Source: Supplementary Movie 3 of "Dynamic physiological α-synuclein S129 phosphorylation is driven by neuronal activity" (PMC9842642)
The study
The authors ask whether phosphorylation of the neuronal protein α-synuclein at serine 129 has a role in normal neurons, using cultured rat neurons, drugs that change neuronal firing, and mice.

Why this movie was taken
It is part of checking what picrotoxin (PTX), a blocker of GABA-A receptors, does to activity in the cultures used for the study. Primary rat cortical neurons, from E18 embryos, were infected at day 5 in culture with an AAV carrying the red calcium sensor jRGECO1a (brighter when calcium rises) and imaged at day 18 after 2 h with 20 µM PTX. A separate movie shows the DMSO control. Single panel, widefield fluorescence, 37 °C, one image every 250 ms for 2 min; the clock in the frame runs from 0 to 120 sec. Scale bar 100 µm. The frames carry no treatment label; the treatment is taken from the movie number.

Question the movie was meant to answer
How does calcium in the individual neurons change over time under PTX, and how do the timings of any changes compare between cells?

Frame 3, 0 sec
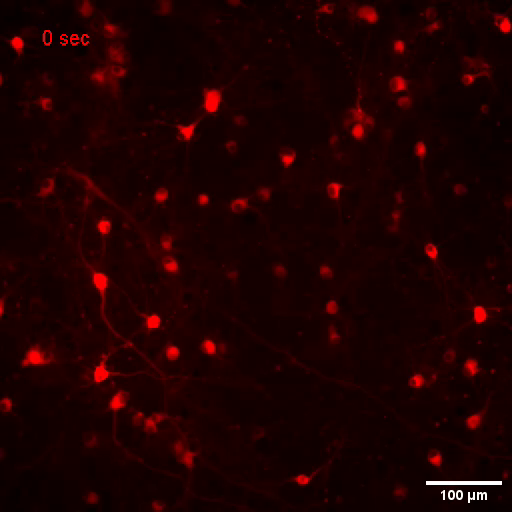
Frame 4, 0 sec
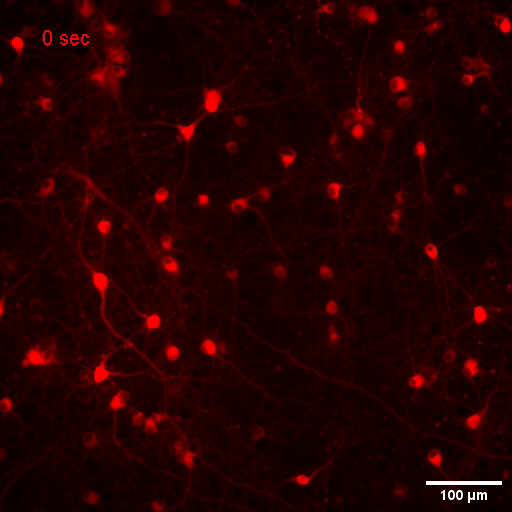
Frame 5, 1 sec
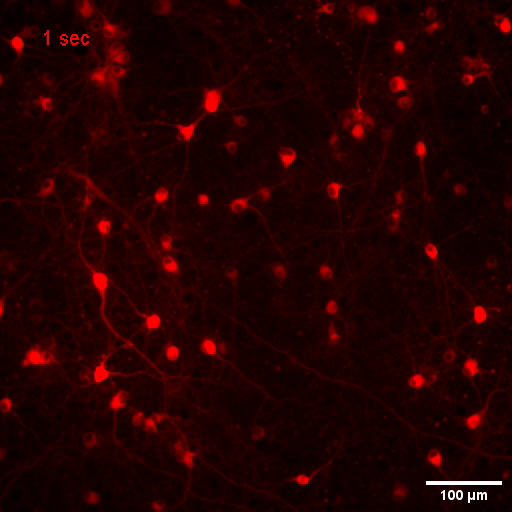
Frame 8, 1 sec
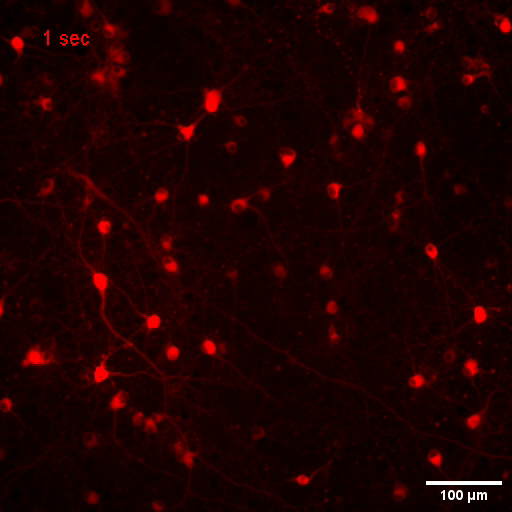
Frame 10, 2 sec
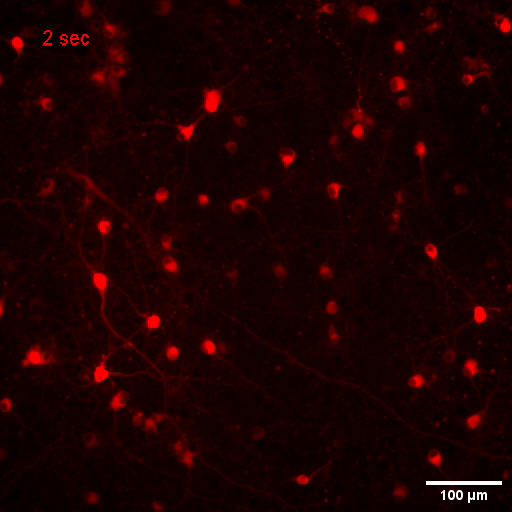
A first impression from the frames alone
One neuron brightens before the field in most bursts, with a lead too long for axonal conduction. In the frames, this soma and its process brighten one or two frames before the field in 44 of 51 bursts, from start to end. From general knowledge, a spike crosses a few hundred micrometres in milliseconds, so a lead near 250 ms or more cannot be conduction time. I infer a slow build-up: either the cell fires on its own between bursts (a pacemaker-like current), or it belongs to a small recurrent group that recruits gradually before the whole network ignites. It could also follow an unlabelled cell or one outside the field, and only infected cells are visible.

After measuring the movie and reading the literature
One neuron fires before nearly every network burst
In one culture of rat neurons with inhibition blocked, one visible cell and its long process light up about a quarter of a second before the rest of the field in nearly all of 52 bursts, but its early firing wanders in time far more than the network's beat, so its onset does not set the beat at a fixed delay.

First, what could not be done: nobody silenced, stimulated or patched this cell, there is one PTX movie, and the control movie is another field with irregular, partly independent firing. So the timing below is seen; cause and mechanism are not tested.

With GABA-A receptors blocked this culture beats very regularly: 52 bursts at 2.31 s with 35 ms of scatter. The first reader noticed one lower-left neuron brightening early, and that holds. Of 163 spots its soma has the earliest half-rise, about 240 ms ahead, followed closely by its own process. Against a field that excludes its region it is ahead in 52 of 52 bursts, by more than half a frame in 48 or 49, and it or its process is first among 99 usable spots in 39 of 51; other cells are first in 12. Overlaying bursts puts the start of its rise about 440 ms before the field is half up, and a pre-burst map picks out this one cell and its process. Unsaturated pixels show the same.

So long a lead cannot be conduction. Whether it reflects an intrinsic current or slow recruitment cannot be told. But one form of the pacemaker idea can be tested: a cell that starts each burst at a fixed delay. Simulated with the same sampling, such a trigger gives a slope of field time on cell onset of at least 0.26. The measured slope is 0.07 (-0.03 to 0.19), with the cell's onset wandering about three times as much as the field. Lead does not predict interval, and two early rises stalled.

Some results pull the other way. At the 50% level the process does follow burst time (r=0.55), though by then the population burst is starting. The soma correlations are weakly positive (r about 0.24, p about 0.1), and another early cell at (335,188) follows burst time (r=0.50). A trigger with variable delay, a hidden earlier cell or a small group is therefore still possible. I favour an excitable, early-joining cell.

The paper reports synchrony near 0 ms and frequency, and electrode bursts in Supplementary Fig. 1, but no order of cells. My earlier remark that peaks hide the lead was wrong: the soma peaks early in 39 of 51 bursts. Leader cells are well known, nearest a single bursting leader tested by stimulation. What remains is one comparison, in one culture, of who is first and who keeps time.

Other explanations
(1) Intrinsically bursting cell that triggers each burst (about 15%). For: earliest visible in 39 of 51 bursts; a published leader is an intrinsic burster (PMC11555060). Against: the fixed-delay form is excluded by the simulation above. Not excluded: a trigger with variable delay set by network readiness, or by later spikes of its discharge. (2) It follows an unseen earlier cell or an off-field focus (about 15%). For: only infected cells are visible in a small part of the culture. Against: nothing direct; it overlaps with the best reading. (3) Low-threshold interneuron (about 7% as an identity). For: GABAergic cells with calcium-permeable receptors respond early to agonists. Against: no marker here, and in that work GABA-A block largely abolished the delay of other cells. (4) Artefact (about 3%): the lead survives thresholds, unsaturated pixels and exclusion of its region from the field. Partly excluded only: a more sensitive cell might reveal sparse early spikes that other cells also fire.

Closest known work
Nearest: PMC11555060 (opened): rat cortical culture; one leader neuron, an intrinsic burster, started 33% of spontaneous bursts, and when it burst a network burst followed in 100%; 4 of 290 stimulated sites could start bursts. Same: one identifiable cell consistently early. Differs: they tested cause; here it is calcium imaging in PTX with no perturbation. What is left as new is the comparison of the cell's onset scatter with the network's interval scatter in this one movie. PMC3704672 (opened): electrode-defined burst leaders. PMC4673430 (passages): predictors within 50 ms before bursts. PMC5549760 (passages): local communities initiate bursts, bicuculline tested. PMC3704913 (opened): calcium imaging, local nucleation by noise focusing. PMC3795681 (passages): cortical cultures in bicuculline, adaptation model. PMC12839610, PMC10987725 (passages): GABAergic hippocampal cells respond early to applied agonists. PMC12347522 (passages): bicuculline rhythm; no leading cell in the passages read. PMC6674346 (early-to-fire cells): not available. Eckmann 2008, leader neurons: seen only as a citation.

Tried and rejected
Saturation (unsaturated soma lobe and process also lead). Threshold choice for the lead (15-50% agree). Sampling phase as the source of scatter (constant-lead simulation gives less than half). A blind test for a fixed-delay trigger (simulated one is detected). A co-active early group (weak partial correlations only). Lone mid-interval firing of the cell: only the early rise near frame 205. DMSO leader search: meaningless multi-frame lags because cells fire independently, not used. My earlier statement that the cell peaks close to the field is withdrawn for the soma.

